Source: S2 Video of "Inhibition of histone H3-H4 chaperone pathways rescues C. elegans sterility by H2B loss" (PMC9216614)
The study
The authors work with the nematode Caenorhabditis elegans. Four of its 17 histone H2B genes are expressed in the germline and early embryo. They delete three of these four by genome editing (H2B triple knockout, H2B 3KO) and study how cells divide.

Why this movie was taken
To follow spindle and chromosomes during oocyte meiosis, filmed in utero in living worms anaesthetised with levamisole, by spinning disk confocal microscopy with a 100X objective. Left panel: wild type ("WT"). Right panel: H2B 3KO ("H2B triple mutant"). Green is GFP::tubulin (microtubules); magenta is mCherry::histone (chromosomes; the text names histone H3, HIS-72). Other cells and nuclei of the worm may also be in view. Time zero is metaphase I. The printed clock runs from 00:00 to 28:00, apparently min:s, over 57 frames, which suggests 30 s per frame; the caption says 1 min. No scale bar is visible in the frames seen.

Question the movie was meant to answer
How do the spindle and chromosomes behave during oocyte meiosis in each genotype, and do the two differ?

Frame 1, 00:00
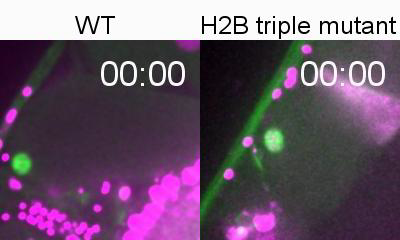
Each panel shows a fertilised or about-to-be-fertilised oocyte inside its mother, assembling a meiotic spindle without centrosomes. In other C. elegans work, microtubules nucleate around six holocentric bivalents, and motors and katanin shape them into a small bipolar spindle. That spindle moves to the cortex, shortens and rotates end-on, then segregates chromosomes twice, expelling one set into a polar body each time and leaving a single set for the maternal pronucleus. The test here is whether chromosomes lacking most of their germline H2B supply, and perhaps packed with fewer or altered nucleosomes, can still organise this spindle, withstand its forces and separate.

Both genotypes have built a compact, cortical metaphase I spindle, so losing three H2B genes does not block assembly. GFP::tubulin concentrates in one rounded mass of similar size near the edge of each large, dim oocyte. The rounded outline may mean an end-on view or an already short spindle, so bipolarity can't be judged. In the mutant, mCherry::histone is spread through most of the tubulin mass as lumps, with no distinct plate; in the wild type, only a trace shows within the tubulin. With one optical view each, this difference needn't be biological. A tapered tubulin tuft tipped by a small histone spot lies at the mutant oocyte's edge, apart from the spindle; it may be maternal or sperm-derived. The bright nuclei outside are other maternal cells, and the clustered small dots beside the wild-type oocyte are probably sperm.

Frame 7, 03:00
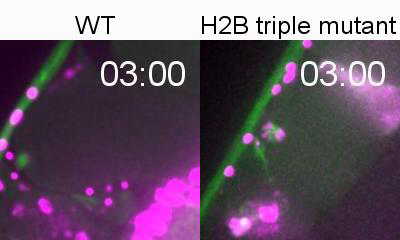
Both spindles lose microtubules, as expected at the metaphase-to-anaphase I transition. In other C. elegans oocytes, APC/C activation lowers CDK1 activity, the spindle shortens, polar microtubules are lost, and microtubules between the separating homologs then drive them apart.

The mutant gets there first. Its GFP::tubulin opens within a minute from a dense ball into bundles, which by 03:00 fan out from the inner side toward the cortex instead of forming one compact rod. mCherry::histone emerges as clumps and parts into two uneven groups between 01:30 and 02:00: a compact inner one and several loose strands or clumps toward the cortex, with tubulin between. This probably is anaphase I, so H2B-depleted bivalents can at least begin to part. The splayed bundles and ragged outer group suggest that the two sets are not pulled evenly, although one optical view can't show whether chromatin lags or bridges.

The wild-type spindle stays in one tight piece while its tubulin falls to roughly a quarter and its width shrinks by about a third. Focus shifted in the first 30 s, but its neighbours then stay sharp, so real shortening is likely. Its chromosomes are barely visible, so segregation can't yet be compared.

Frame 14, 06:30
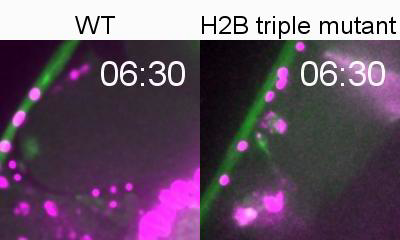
The wild-type oocyte completes anaphase I and probably expels its first polar body. By 04:00 its tubulin has become a rod about 1.6 times longer than wide, with a faint mCherry::histone signal at each end, as expected for two chromosome sets pushed apart by microtubules between them. At 05:30 the tubulin is in two pieces, a small one against the cortex and a larger one inside. By 06:30 the small piece has become a spot in the gap outside the oocyte, a likely polar body, while the inner patch is already spreading again, so microtubules are regrowing around what the oocyte kept. The focal plane jumped around 05:00, and the histone signal is weak, so the chromosomes can't be counted.

The mutant does not make this clean split. Its deeper mCherry::histone group gathers into one compact, bright mass, while the cortical group stays loose and clumpy, and GFP::tubulin between them thins but remains. The gap between the groups barely widens after 03:00, so most visible movement had already happened. No polar body can be recognised. The ragged cortical set could reflect poorly packed chromatin or stuck homologs, but a tilted view could look similar.

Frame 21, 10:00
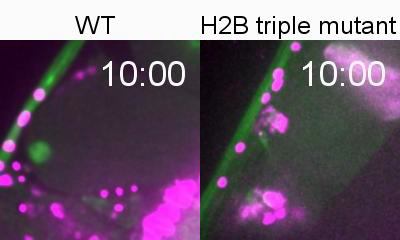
The wild-type oocyte builds its meiosis II spindle. The GFP::tubulin patch left after anaphase I gains about threefold in total signal from 06:30 to 10:00 and rounds up into a mass as wide as the first spindle, while the neighbouring nuclei stay sharp. In other C. elegans oocytes, partial CDK1 activity after anaphase I lets microtubules reassemble around the retained chromosomes, and the nuclear envelope stays away: pore protein and lamin return only when the pronucleus forms (PMC11222656). The small spot carrying both markers stays in the gap outside the oocyte and does not join the new spindle, which fits a first polar body. Chromosomes inside the spindle are too faint to resolve.

The mutant shows no comparable regrowth. Tubulin between its two chromatin groups stops thinning but stays weak and never rounds up. The compact inner mass holds its size until about 08:30, then widens by about a third by 10:00 and abuts the loose cortical clumps. Both features suggest an oocyte leaving anaphase I without re-entering a metaphase state, with its retained chromatin starting to decondense. Rejoining of the two sets is also possible. Tissue below shifted markedly between 08:00 and 09:00, so a changed optical section could help close the gap or hide a second spindle. The separate tubulin tuft thins by 10:00.

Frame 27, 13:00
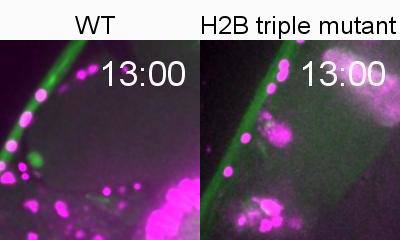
The two oocytes now appear to be in different states: the wild type peaks and then compacts a second spindle, while the mutant's inner chromatin swells with only a leftover of its first one. In the mutant, the compact mCherry::histone mass becomes larger, rounder and softer-edged, most clearly after 11:00. This strengthens decondensation over simple rejoining of the sets, and the chromatin is probably returning toward an interphase-like, pronuclear state without assembling meiosis II. Its brightness dips around 12:00 and recovers, so defocus may exaggerate the swelling. Between this mass and the cortical clumps, the last GFP::tubulin gathers from 11:00 into one compact patch. It sits where a late-anaphase midzone or midbody would, so a single division may still be trying to finish there. The cortical clumps still abut the mass, with no recognisable polar body.

The wild-type spindle's tubulin peaks near 11:00. It shows faint internal dark bands around 12:00 that might be chromosomes excluding tubulin, then shrinks between 12:30 and 13:00 into a smaller oval closer to the cortex. Shortening before anaphase II would fit, although surrounding nuclei change focus at the same time. The spot outside the oocyte remains separate.

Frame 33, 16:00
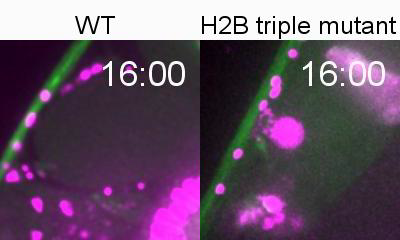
The mutant's inner chromatin now looks like a true nucleus, probably an enlarging pronucleus formed without a visible meiosis II. Its diameter grows by about 40%, so its volume nearly triples, and it becomes nearly spherical and evenly filled. mCherry::histone sits near the display ceiling and does not fall, although swelling alone would dilute it; the nucleus is therefore probably sealed by an envelope and importing histone from the oocyte cytoplasm. The tubulin patch between nucleus and cortical chromatin fades after 14:00 and is almost gone by 15:00, so the last trace of the division apparatus dissolves with the two chromatin masses still touching. The cortical chromatin stays a loose, lacy cluster and does not swell, suggesting it lacks a functional envelope or sits in a polar body; no boundary is visible to decide.

The wild-type oocyte goes through anaphase II. GFP::tubulin drops steeply from 13:30 and is almost gone by 16:00. From 15:00 a faint histone dot appears at the inner side of the remaining tubulin and moves away from the cortex, with weak tubulin behind it. This is probably the retained chromosome set. A second histone spot stays at the cortex; its position fits the earlier polar body, so the set expelled in meiosis II isn't separately resolved.

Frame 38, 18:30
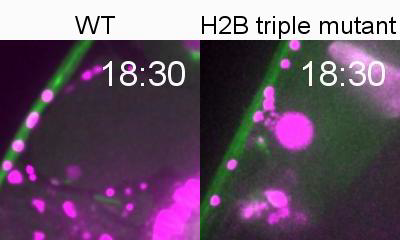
The wild-type oocyte turns the chromosome set retained after meiosis II into a maternal pronucleus. The faint mCherry::histone dot keeps moving inward along the edge of the cell and, from 16:30, widens by about half into a small, round, clearly brighter mass by 18:30. It can be followed as one object from anaphase II, so the nucleus forms from that set, although sharper focus at 18:30 adds to its brightness. A thin GFP::tubulin strand trails from it toward a histone-positive spot at the cortex, probably the residual anaphase II bridge to the second polar body.

The mutant nucleus keeps growing steadily, by roughly 15% in diameter, and stays spherical and bright, supporting continued import through a sealed envelope. It is nearly three times as wide as the young wild-type nucleus, which would fit extra chromatin or its earlier start, but optical section and marker level could contribute. Its near edge draws away from the lacy chromatin, which condenses into a few small clumps. The clumps keep their place at the oocyte's edge while body-wall nuclei slide past, so they probably belong to it. The tubulin tuft also stays, but tissue below the oocyte does not slide with the body wall either, so the tuft could still be maternal.

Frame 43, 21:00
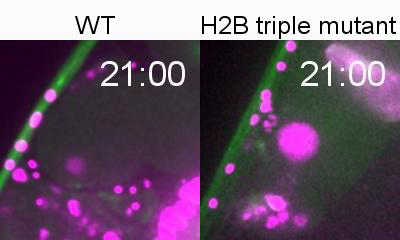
Both oocytes now behave as though meiosis is over, each with a rounded nucleus beside the cortex and no new spindle. In the mutant, the nucleus has stopped growing since 18:30 and has moved inward from the cortical chromatin, opening a clear gap. With no visible strand linking them, the nucleus and clumps are probably physically separate by now. The clumps form a small ring-like cluster that neither swells nor fills, which keeps a polar body or unenclosed, abandoned chromatin as the likeliest readings. The tubulin tuft and its histone spot dim; having been there beside the intact metaphase spindle, they can't be a remnant of anaphase.

The wild-type pronucleus widens by about a fifth, nearly all by 20:00, then only brightens, as histone import into a growing nucleus would do; neighbouring nuclei change focus around 20:30, so part of the brightening may be optical. It leaves the tubulin strand behind at the cortex, so it has come free of the presumed polar body. From about 19:30 the zygote's surface also begins to notch inward partway along its length. This may be the pseudocleavage furrow, which in other zygotes forms during polarity establishment with cortical actomyosin flow (PMC5117871).

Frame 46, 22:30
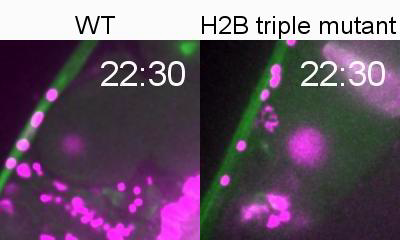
The wild-type zygote now appears to be moving its maternal pronucleus away from the site of meiosis. The nucleus speeds up over the interval, travelling about 1.3 of its diameters in all while nearby body-wall nuclei barely move. The tubulin strand at the cortex also holds its place until 22:00, so the nucleus is moving within the cell and not being carried by it. Dynein pulling along microtubules of the sperm asters is the known engine, but no aster can be linked to this nucleus. A bright GFP::tubulin focus at the far upper edge of the view lies beside or beyond the zygote's border, where similar foci flashed earlier, so it more likely belongs to a neighbouring embryo. The notch in the zygote's surface deepens, fitting a pseudocleavage furrow and an actively contracting cortex at the time pronuclei migrate.

The mutant nucleus also moves, but less: it edges inward and the gap to the cortical chromatin widens, perhaps the start of similar migration. Its mCherry::histone dims, its outline seems smaller and its edge softens by 22:30. Because the cortical chromatin resolves into a ring of separate clumps at the same time, a changed focal plane explains this better than histone loss or envelope breakdown. That chromatin still looks condensed, unlike the nucleus beside it.

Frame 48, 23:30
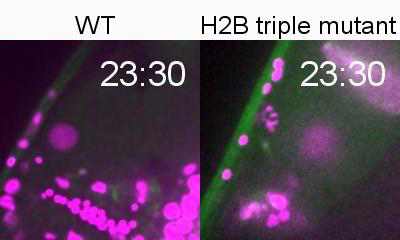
The wild-type zygote now clearly carries an intact maternal pronucleus: it becomes a sharp-edged disc evenly filled with mCherry::histone, as expected for decondensed chromatin inside a sealed envelope. Its apparent width jumps by about 40% within 30 s, by 23:00, which is too fast for growth and means the focal plane has reached its middle. Body-wall nuclei then dim at 23:30 as the plane moves further. The pronucleus also shifts by about half its diameter toward the body wall, so it is still mobile, though not yet heading for the cell's far end. The surface notch is deepest around 23:00. A small spot carrying both histone and tubulin becomes clear at the zygote's edge, with a faint tubulin strand attached, just where the meiosis II strand lay. It is therefore probably the second polar body. No sperm aster is visible, so sperm-aster pulling remains unproven.

The mutant nucleus edges further inward from the condensed cortical chromatin, mainly after 23:00, while dimming and blurring. Its neighbours stay sharp and its diameter barely changes, so the nucleus itself is probably moving out of the focal plane; tubulin shows no invasion that would suggest a spindle. With the wild-type nucleus in better focus, it is about three-quarters as wide as the mutant's, so much of the earlier difference was optical.

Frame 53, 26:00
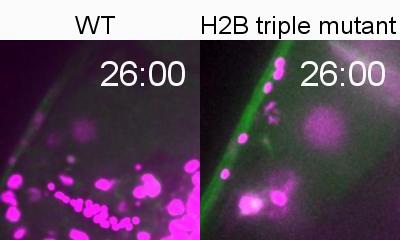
Both post-meiotic nuclei move inward, probably pulled or pushed by cytoplasmic forces while staying interphase-like, with no new spindle. The wild-type pronucleus travels about four-fifths of its diameter away from the body wall, nearby body-wall nuclei hardly shifting. The spot carrying both markers, the likely polar body, slides the opposite way along the cell's edge, so the pronucleus really changes position relative to the cortex. It dims and seems to shrink from 24:30, but body-wall nuclei fade too, so it is probably leaving focus. A fainter histone mass emerges on its body-wall side from 25:00; it could be an out-of-plane maternal nucleus, and nothing such as a nearby centrosome marks it as the sperm pronucleus. The surface notch becomes shallower, as a pseudocleavage furrow does when it relaxes.

The mutant nucleus moves about two-fifths of its diameter, mostly before 25:00. It brightens and regains a clearer round outline, so its earlier dimming was a passing loss of focus. The cortical chromatin stays clumped and left behind.

In its sharpest recent view the wild-type nucleus was only about two-thirds as wide as the mutant nucleus, if the panels share a scale. Extra chromatin kept after a failed or skipped meiosis II could explain this, as could longer growth, and neither section is sure to pass through the nuclear middle.

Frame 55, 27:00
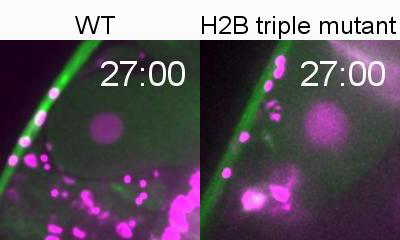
The wild-type zygote keeps a single visible, interphase-like pronucleus that has moved further in from the body wall. The mCherry::histone disc regains a crisp edge and looks about 40% wider, mostly because the focal plane changed: body-wall nuclei sharpen and the row of probable sperm disappears. Those body-wall nuclei barely move while the pronucleus shifts by about four-fifths of its diameter, mainly after 26:30, so inward migration is likely and speeding up, though the new section may exaggerate it. The zygote's smooth boundary is now visible, its earlier notch gone, and the small spot lies in the gap just outside it. Position and the tubulin it carries make this probably a polar body, unlike the neighbouring maternal or sperm nuclei, which show histone only. The fainter mass seen beside the pronucleus is gone by 26:30 as focus changes, so it was probably a maternal nucleus in another plane.

The mutant nucleus hardly moves and its outline sharpens. It remains about 30% wider than wild type, now with both well focused. Its cortical chromatin stays clumped, and no GFP::tubulin spindle forms around either nucleus.

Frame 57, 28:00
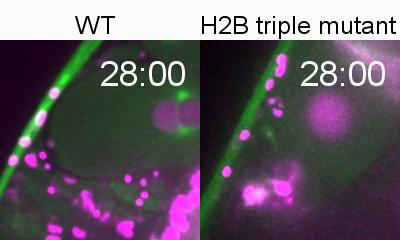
The wild-type zygote brings its two pronuclei together. The maternal pronucleus travels about two of its own diameters in a minute, faster in the second half, while the body-wall nuclei stay put. A second mCherry::histone nucleus, almost certainly the sperm pronucleus, enters the view at 27:30 and abuts it by 28:00; in those 30 s the maternal nucleus covers about four times the distance moved by its partner's visible edge. Two bright GFP::tubulin foci flank their junction, as sperm-derived centrosomes do. In other zygotes, too, both pronuclei accelerate before meeting nearer the sperm's end of the cell, and the sperm nucleus with its asters meets about five times the drag of the maternal one (PMC5838244). This strongly supports the sperm-aster pulling that was unproven until now, with dynein on the nuclear envelope as the known motor. Both envelopes still look intact, and no mitotic spindle has formed.

The mutant nucleus moves only about a quarter of its diameter, partly shared with neighbouring tissue. It remains about 30% wider, with no partner or aster visible, while cortical clumps persist. Migration may be delayed, but a sperm pronucleus outside the view can't be excluded. The movie supports abnormal meiotic segregation, without proving a skipped meiosis II or extra chromosomes.

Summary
A *C. elegans* oocyte builds a spindle around its chromosomes without centrosomes, divides twice at the cortex, then encloses the retained chromosomes in a maternal pronucleus. At 00:00 both genotypes have a compact metaphase I spindle. The wild-type spindle becomes a short rod with faint mCherry::histone at both ends by 04:00, splits in two at 05:30, and leaves a probable first polar body outside the oocyte at 06:30. A second spindle regrows, peaks near 11:00 and is almost gone by 16:00. From 15:00 a histone dot moves inward from it and grows into the pronucleus seen by 18:30. By 28:00 this abuts a second, probably paternal, pronucleus, with two GFP::tubulin foci, probably centrosomes, flanking their junction.

In the mutant, mCherry::histone parts into two ragged groups by 02:00, amid splayed microtubule bundles, and they barely move further apart after 03:00. Tubulin between them shrinks to a small patch (11:00 to 14:00) and vanishes by about 15:00, with no second spindle visible. The inner mass swells into a round nucleus by 16:00, probably sealed and importing histone, and later moves inward. The cortical chromatin stays clumped to 28:00. Losing three H2B genes therefore doesn't prevent this oocyte from assembling a spindle or a nucleus, but its chromosome segregation looks abnormal.

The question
The movie answers partly. The genotypes differ from anaphase I on: wild type separates two sets on a compact rod (04:00 to 05:30), regrows a spindle (06:30 to 11:00) and divides again (13:30 to 16:30) before its pronucleus forms. The mutant shows one ragged, incomplete-looking separation, then goes straight to a large nucleus beside cortical clumps. Two other movies of the study, a control oocyte and an H2B 3KO oocyte with a suppressor mutation, also regrow a second spindle between about 7 and 13 min, which makes its absence here unlikely to be normal timing. Wild-type chromosomes are faint, so they can't be counted. No polar body is convincingly identified in the mutant. Focus changes, notably around 08:00 to 09:00 in the mutant, could hide a spindle. One oocyte per genotype can't show how often this happens.

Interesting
1. The mutant's inner chromatin forms a nucleus while chromatin that touched it stays clumped (18:30, 28:00). The clumps may lack an envelope or sit in a polar body. The contrast is clear, its cause isn't. Membrane and lamin or nuclear-pore markers would test this.

2. The mutant nucleus appears earlier and is about 30% wider than the wild-type pronucleus (27:00, 28:00), roughly twice its volume if scales match. It stops growing by about 18:30, some eight minutes after it starts to swell, so longer growth alone is a weaker explanation; it may have skipped meiosis II and kept extra chromosomes. I am moderately sure of the size difference, less of the cause. Z-stacks, counts of chromosomes at first mitosis, and a cyclin B reporter would help.

3. A tubulin tuft tipped by a histone spot sits beside the mutant spindle at 00:00 and is still visible as tubulin at 28:00, so it can't be an anaphase remnant. Another movie of the study shows a comparable tubulin thread along an egg's border beside small nuclei, so it may be a maternal structure; a sperm or a stray chromosome is also possible. Confidence is low; chromosome FISH, a kinetochore marker and more oocytes would tell.

4. The wild-type zygote's surface notches inward from about 19:30, most deeply near 23:00, and is smooth again at 27:00, probably the pseudocleavage furrow. A myosin or actin marker would confirm it and show whether the mutant's cortex does the same.

